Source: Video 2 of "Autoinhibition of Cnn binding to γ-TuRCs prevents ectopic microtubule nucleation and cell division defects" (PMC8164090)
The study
The authors ask how binding between Cnn and γ-tubulin ring complexes, which nucleate microtubules, is regulated. They inject mRNA encoding modified Cnn into unfertilized Drosophila eggs. Phosphomimetic mutations in a central domain make the translated protein assemble into scaffolds throughout the cytosol. Scaffolds with different N-terminal regions are compared.

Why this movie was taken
It is part of the description of scaffolds and microtubules over time. The caption says these are Cnn-T scaffolds, meaning that the start of the centrosomal Cnn isoform is replaced by that of the testes-specific isoform; the label in the frames says only "Cnn scaffolds". Green is GFP-tagged Cnn; magenta is Jupiter-mCherry, a microtubule-binding protein. Overlap looks white. Single merged panel, live confocal imaging. The methods give one frame per 30 s for such movies; no clock is printed, and file frames may be repeated. Scale bar 5 µm.

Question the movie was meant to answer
How is the microtubule signal arranged on, around and between neighbouring scaffolds, and does this change over time?

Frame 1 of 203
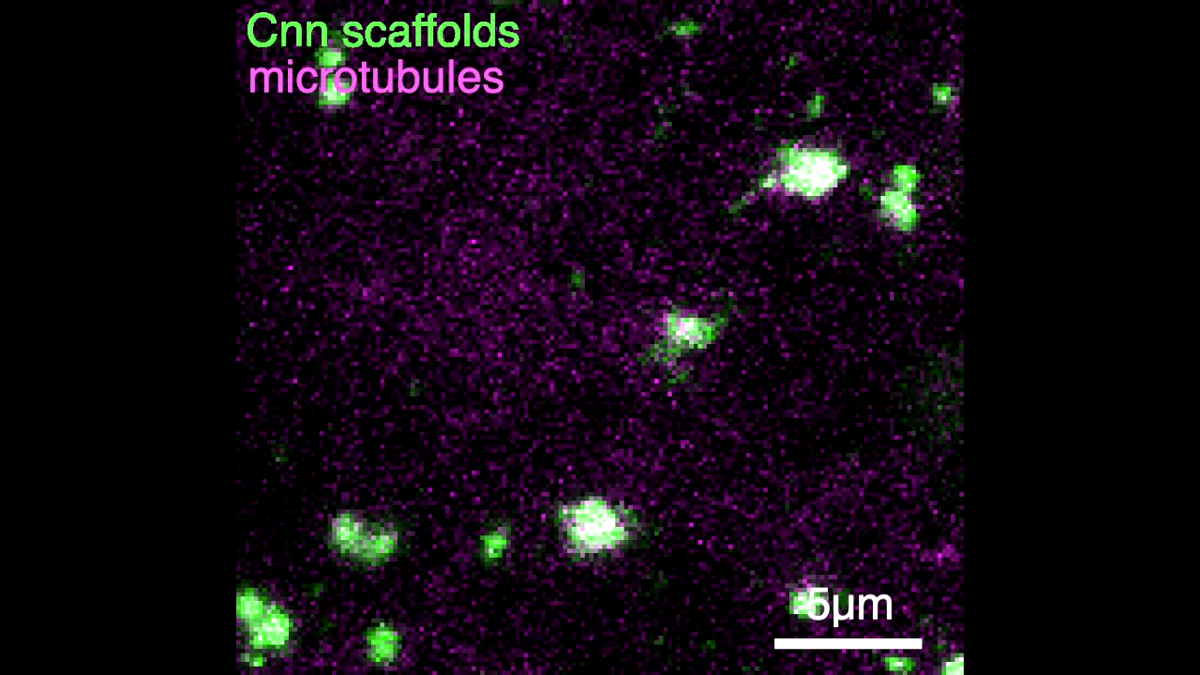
This is the cytoplasm of an unfertilized fly egg, which has no sperm-derived centrioles and so no centrosomes to organize microtubules. At a normal mitotic centrosome, Polo kinase phosphorylates Cnn, which assembles into a scaffold around the centrioles. Cnn's N-terminal CM1 domain binds γ-tubulin ring complexes, the templates from which microtubules grow. Here phosphomimetic mutations bypass the kinase step, so GFP-Cnn assembles without centrioles. The testes-type start of Cnn-T lets the experiment ask whether that N-terminal region affects recruitment of γ-tubulin complexes, with Jupiter as a readout of the microtubules that result.

Scaffolds have already formed, as scattered clumps from under 1 µm to almost 3 µm across. The largest are strongly co-labelled by Jupiter, while several smaller ones are nearly pure Cnn, so microtubule accumulation differs between scaffolds. The Jupiter signal sits mostly on the scaffolds, probably as microtubules too short or dense to resolve, and no clear asters radiate outward. One large scaffold extends a tail about 1.5 µm long containing Cnn and some Jupiter, perhaps scaffold material drawn along a microtubule bundle; at fly embryo centrosomes, Cnn is known to spread out along microtubules and break off as flares (PMC11804907).

No microtubule link between neighbours is evident. The Jupiter between them is not uniform, though: a broad cloud about 10 µm across, faint but roughly three times brighter than the dimmest cytoplasm, lies in the open space between the central and lower-left scaffolds. It has no resolved strands, so it could be sparse short microtubules or an array out of focus.

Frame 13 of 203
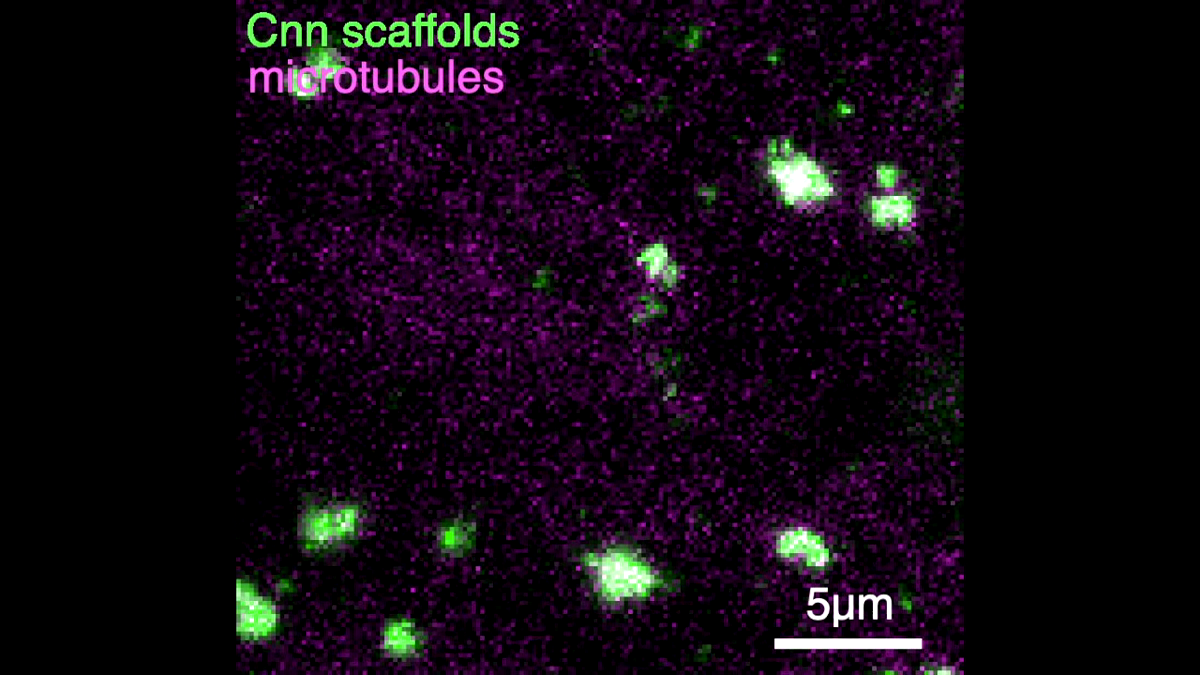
The scaffolds are being moved through the cytoplasm individually, while their microtubules stay concentrated on them. Several have shifted by about 1-2.5 µm in different directions, so drift of the whole egg cannot explain it; local cytoplasmic flow or forces from microtubules and motors could, and these frames cannot separate the two. The central scaffold moved furthest, and a broken string of faint Cnn pieces, a few with weak Jupiter, now trails several micrometres behind it. This may be material stretched or shed from its ragged edge, though small scaffolds entering the focal plane could look the same.

The large scaffold's tail is no longer visible, so that extension was either short-lived or left focus. The two lobes of its neighbour now look more distinct, hinting at loose attachment. Jupiter remains strongest on the larger scaffolds, with no asters and no continuous microtubule bridge, so despite this movement no network between scaffolds is evident yet.

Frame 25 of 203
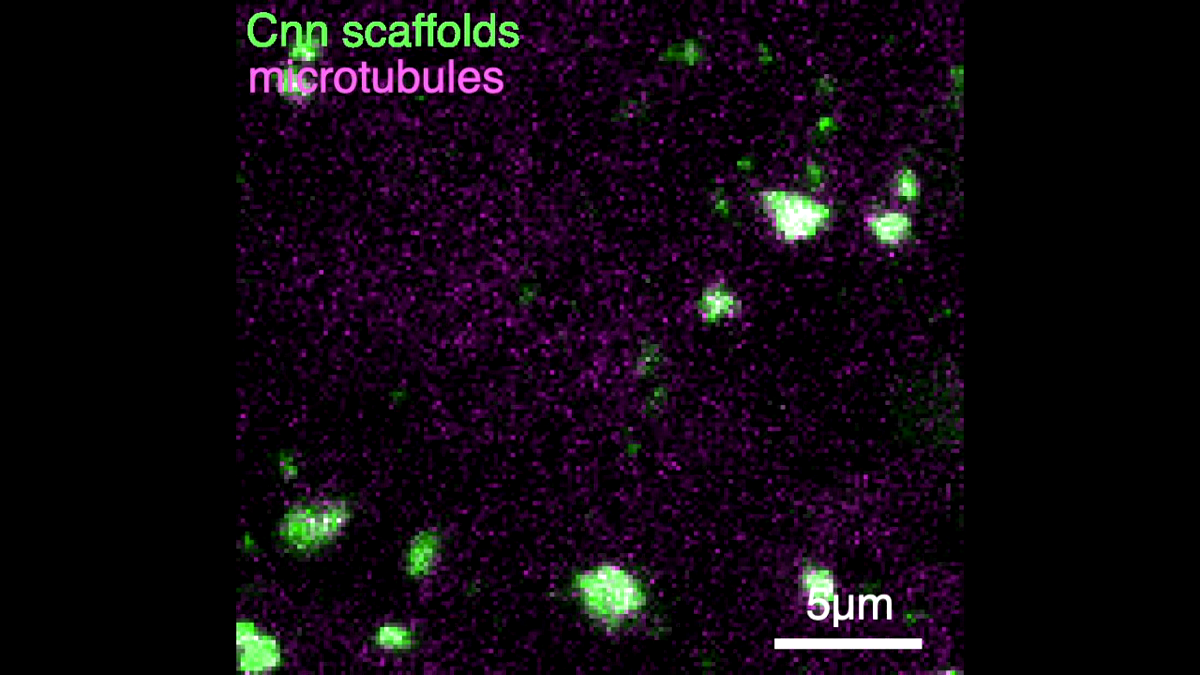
The scaffolds are still being moved while keeping their microtubules, and weak attachments within them seem to be giving way. Many bodies share a direction of displacement, but by differing amounts up to about 1.5 µm, which fits cytoplasmic flow or drift with individual motion on top. The central scaffold instead moved about 2.5 µm, largely sideways, toward the large Jupiter-rich scaffold, and became more compact. The string of faint Cnn pieces did not follow it, so any link between them was weak or absent.

The large scaffold has lost its small Cnn-rich projections, and small bodies with little Jupiter now lie nearby. They could be detached fragments or scaffolds entering focus. The two-lobed neighbour's parts lie slightly further apart, supporting loose attachment.

Jupiter fringes a few scaffold edges, including the central one, perhaps short microtubules reaching just beyond the Cnn. Still no asters or bridges are resolved, so the central scaffold's approach shows no visible microtubule tether pulling it.

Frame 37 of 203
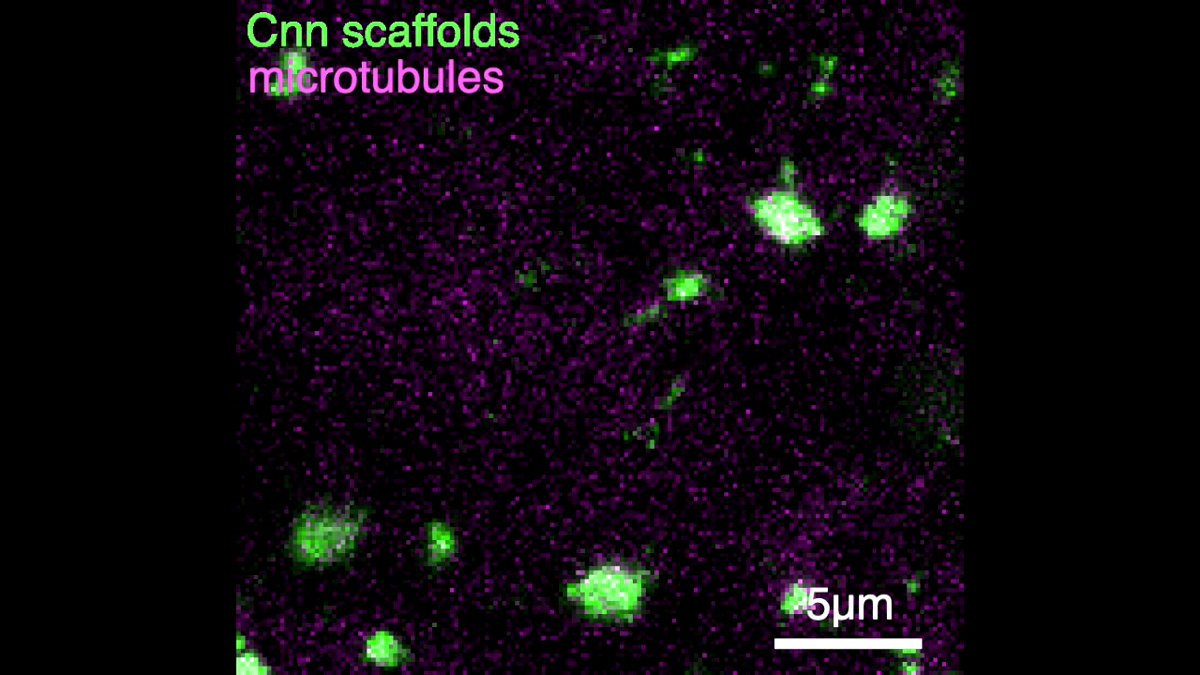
Jupiter is falling on most of the main scaffolds at once, while scaffold pieces come together. The signal drops by about a quarter to a third on the large scaffold and the bottom one, and by more on the central scaffold and the two-lobed neighbour. Cnn brightness hardly changes on most of them, so a simple focus shift is not the easiest explanation; loss of scaffold microtubules is more likely, though Jupiter could also be leaving microtubules that remain.

The two-lobed neighbour has become one compact body about 1.7 µm across, with the same total area as its separate lobes had. Its lobes have probably joined, although one could have turned partly behind the other. A small Cnn body beside the large scaffold now appears joined to it as a short projection with weak Jupiter. This corrects the earlier emphasis on weak attachments giving way, since short extensions may be captured pieces as readily as stretched or shed material.

The central scaffold moved over 1 µm sideways, no closer to the large scaffold. Next to it lies a thin streak about 1.5 µm long containing Cnn and Jupiter, probably one of the faint pieces, perhaps lying along a short microtubule bundle. No continuous microtubule bundle or aster is resolved between the main scaffolds.

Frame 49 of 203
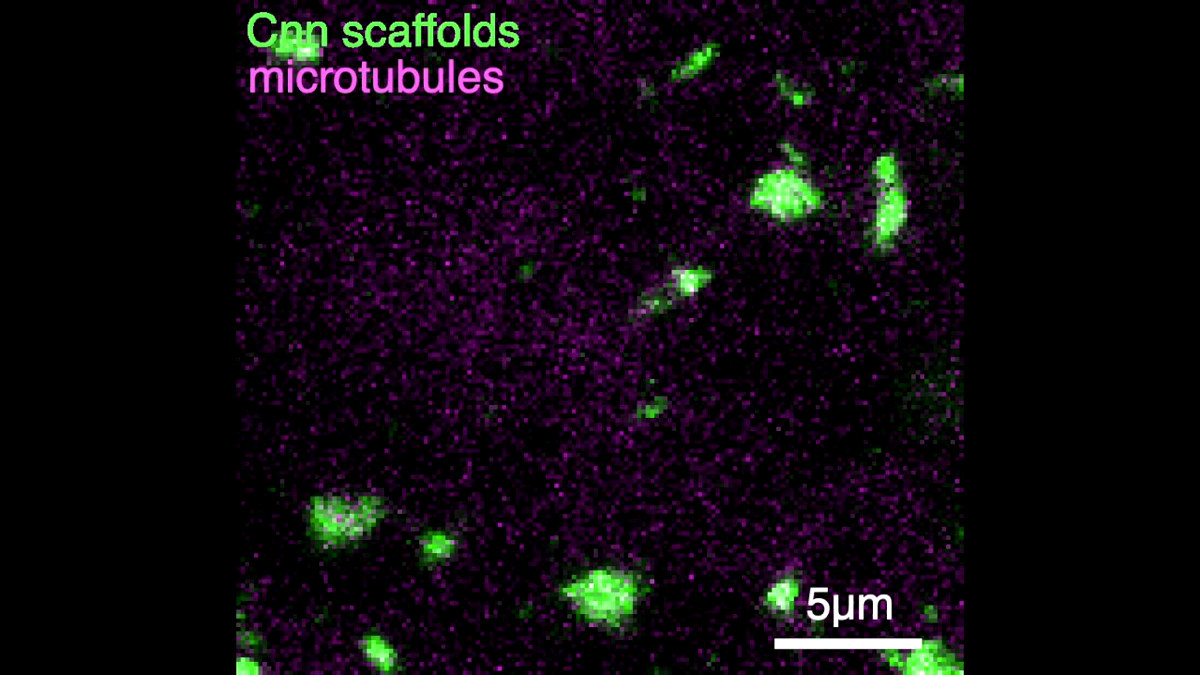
The largest scaffolds are still losing Jupiter, while their attachments prove deformable and variable. Since the start the large scaffold and the bottom one have lost more than half of their Jupiter with little change in Cnn, so their microtubules have probably thinned out in under three minutes. The central scaffold and the lower-left one have regained some in this interval, so the loss is not shared by every scaffold at every moment.

The two-lobed neighbour, compact in the last note, is now about 3.5 µm long, with a small Cnn-rich lobe joined to a larger one by a narrow, dimmer neck. This weakens my reading that its lobes had fused. Its visible area has grown by over a third, so turning into view or meeting another piece fits better than stretching alone.

The central scaffold has barely moved, and its streak has stayed beside it, now nearly touching, with Jupiter in both the streak and the adjoining scaffold edge. That persistence favours a real link, possibly a short microtubule bundle carrying Cnn, over a chance pass. The large scaffold likewise kept its Cnn projection, now tilted, while moving about 0.8 µm. Still no aster or continuous bridge between the main scaffolds is resolved.

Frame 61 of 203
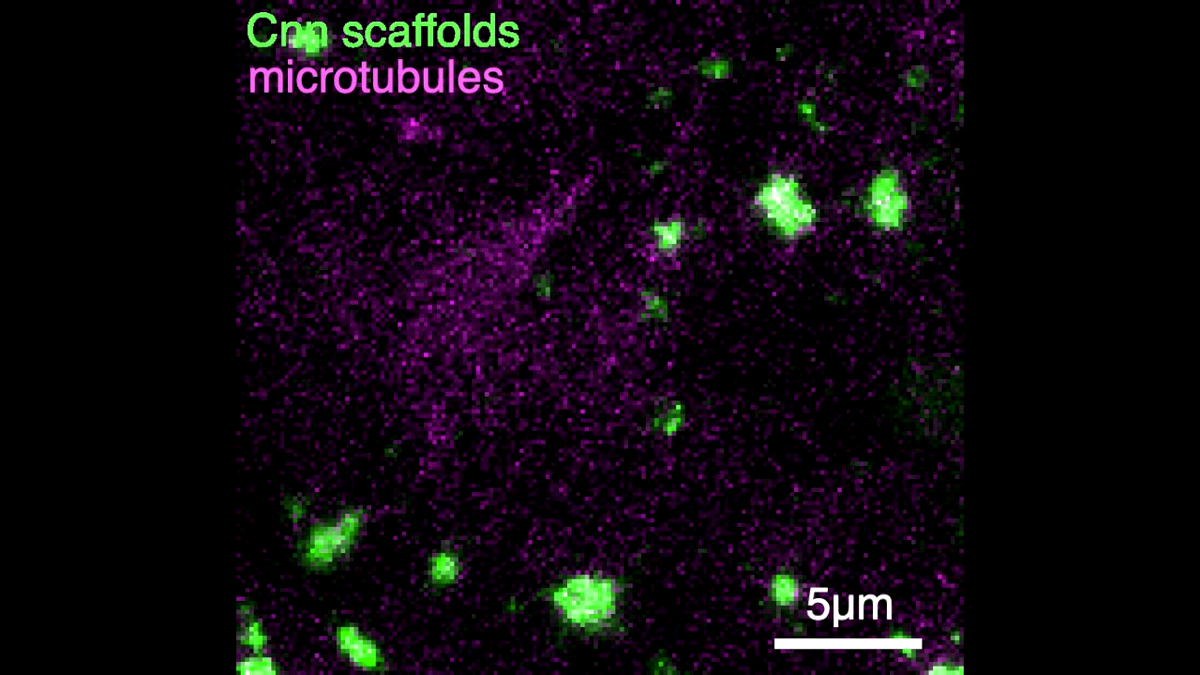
Microtubules are now becoming organized away from the scaffolds. A fan of Jupiter signal, roughly 6 µm across, has strengthened in open cytoplasm, inside the faint Jupiter cloud present from the start, and narrows into a streak several micrometres long, probably a bundle. Cnn is not enriched along it. The fan could be assembling in the cytosol from short microtubules already in the cloud, or it could be the edge of an array centred on a scaffold above or below focus. In fly embryos without functional Cnn, cytosolic asters can form by an Augmin-dependent route (PMC3898610), so growth away from Cnn is plausible. The streak points roughly toward the upper scaffolds but stops short of them.

The central scaffold has moved nearly 2 µm, apparently leaving its former streak behind as a separate piece. That weakens the stable link I favoured. The two-lobed neighbour is compact again, about 2 µm long, which fits turning or reversible stretching better than steady fusion. Jupiter on the large scaffold has stopped falling but is still only about half its starting level, and no scaffold in focus shows a clear aster or bridge.

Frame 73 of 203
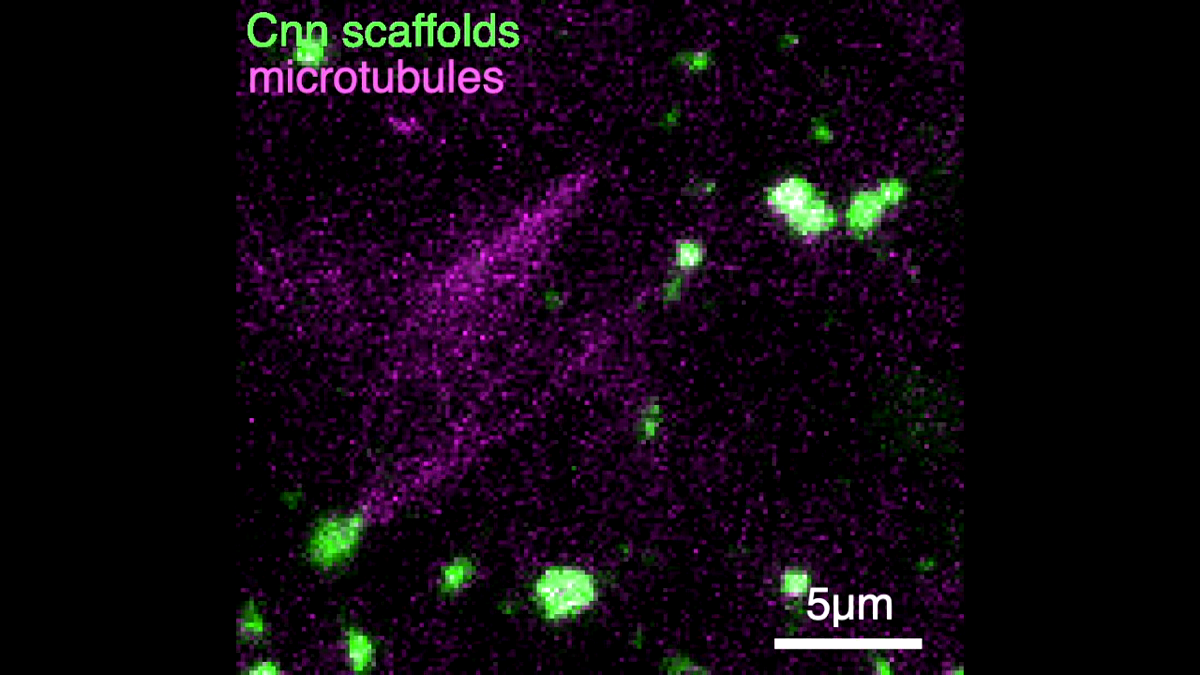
Microtubules are now gathering into long, roughly parallel bundles, and one meets a scaffold in focus. The earlier streak has brightened and lengthened to about 6-7 µm, while a second, weaker band has appeared alongside it. This band starts at the tip of the lower-left scaffold, runs about 5 µm into the cytoplasm and continues as faint patches toward the central scaffold. It makes a scaffold-linked array more plausible than my last note allowed. The scaffold could be nucleating these microtubules or capturing and focusing ones made elsewhere; probably crosslinkers or motors align them. The stronger bundle still ends with no visible Cnn, so an anchor out of focus or cytosolic assembly remains possible.

The central scaffold has a faint Cnn piece on the side facing the patches, but no continuous bridge is resolved. The large scaffold and its neighbour, two-lobed again, have closed to under 1 µm without visible Jupiter between them, so cytoplasmic flow or turning could explain their approach.

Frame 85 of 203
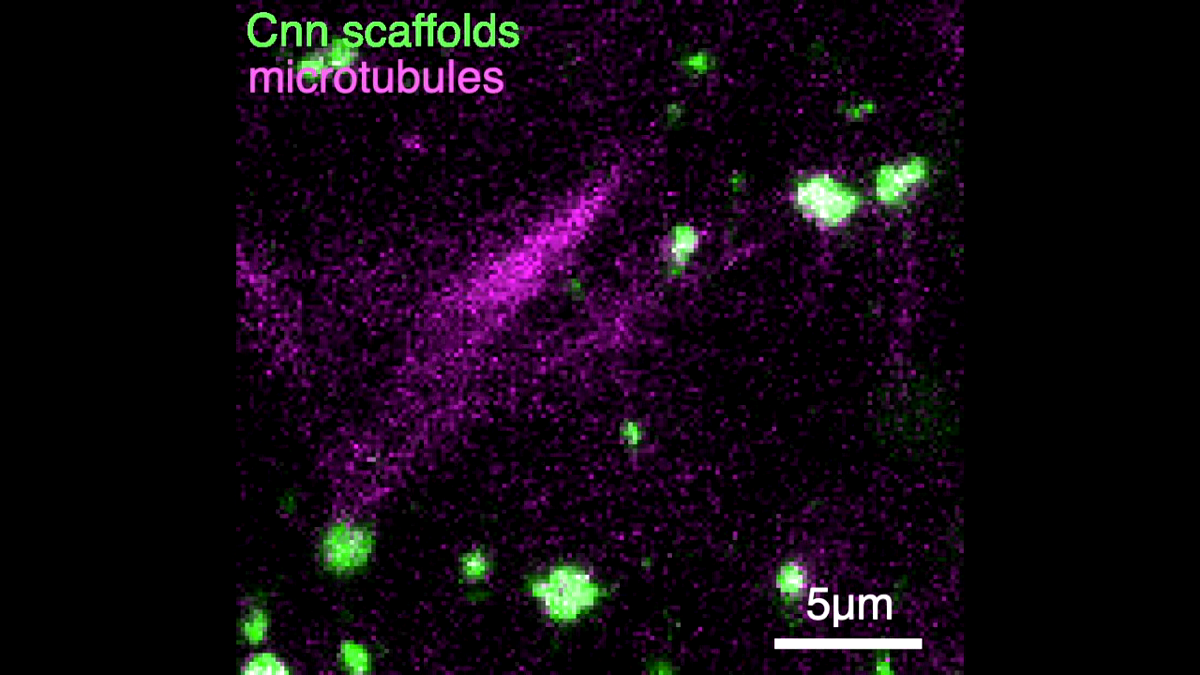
The microtubule bundles are growing denser and now look like parts of one larger array. The Jupiter in the array has nearly doubled within this interval and its area has grown too, so tighter packing alone cannot explain it; more polymer, or more of the array in focus, is needed. The main bundle tapers at its upper end, while its lower end fans out and merges with the weaker band leading to the lower-left scaffold. That scaffold has rounded up and lost its tip, yet Jupiter still reaches it or nearly so, which supports a lasting association without showing where the microtubules are nucleated.

The rise is not confined to this array. A second Jupiter accumulation without visible Cnn has brightened at the edge of the field beside the fan, fainter signal lies below the large scaffold and its neighbour, and Jupiter on the large scaffold has recovered most of its early loss. Conditions across this cytoplasm may have become more favourable for microtubules.

The bundle, a small Cnn piece beside it and the large scaffold have all shifted about 1 µm in a similar direction, so flow probably carries them together. The central scaffold moved less and now adjoins its faint Cnn piece. Beyond it, a short Jupiter streak points toward the large scaffold, perhaps an early link, but gaps remain, and the main bundle's upper end still has no visible Cnn.

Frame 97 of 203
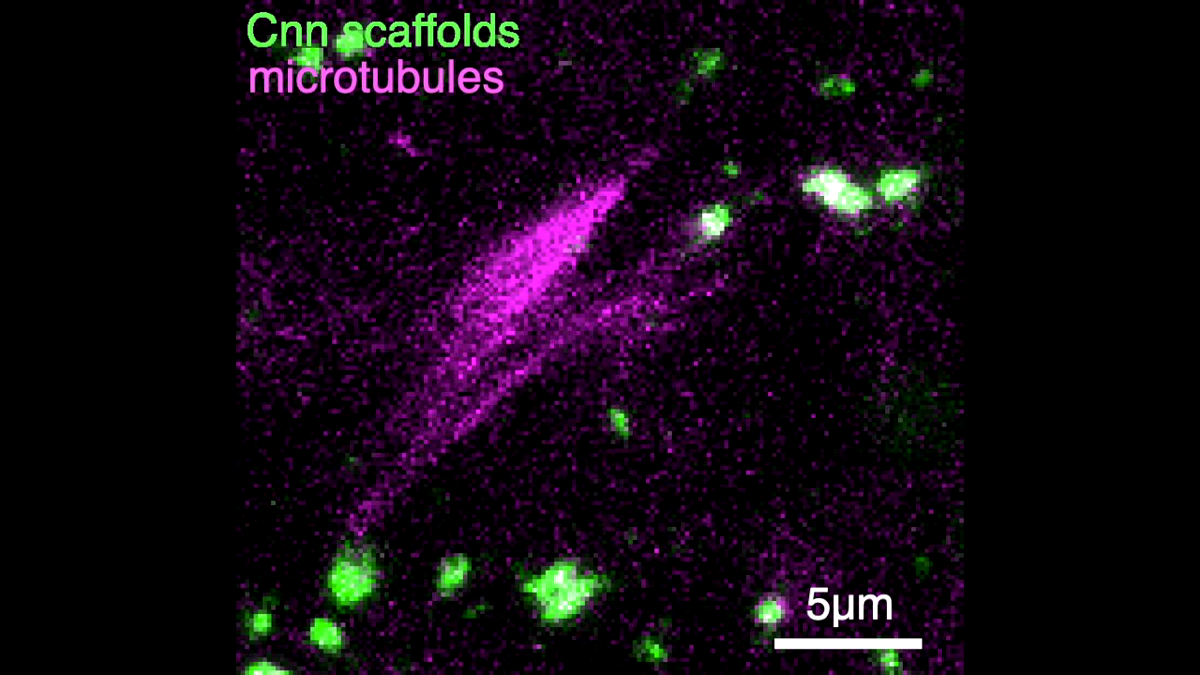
The microtubules are consolidating into a spindle-shaped array whose lower side now nearly spans the gap between two scaffolds. The main Jupiter bundle is much brighter and wider, and the weaker band has sharpened into a curved bundle. Both converge just short of the lower-left scaffold, whose faint fringe faces their tip. The weaker bundle's other end splays toward the central scaffold, which now has a faint tail of Jupiter and Cnn on that side. This strengthens the case for a link between scaffolds, though small gaps remain at both ends.

The two scaffolds have moved almost 2 µm further apart, roughly along the bundle. Growing or sliding microtubules could be pushing them, but other scaffolds also shifted in varied directions, so flow remains possible. It also means the common flow I favoured last time is not a full explanation. The second accumulation at the field edge has partly faded, through shrinkage, gathering into the array or loss of focus. The main bundle's upper tip still has no visible Cnn, leaving its origin open.

Beyond the central scaffold, the large scaffold and its neighbour have closed their gap and now touch through a faint Cnn contact. No microtubule bundle is resolved there, so direct Cnn adhesion or chance contact would be enough.

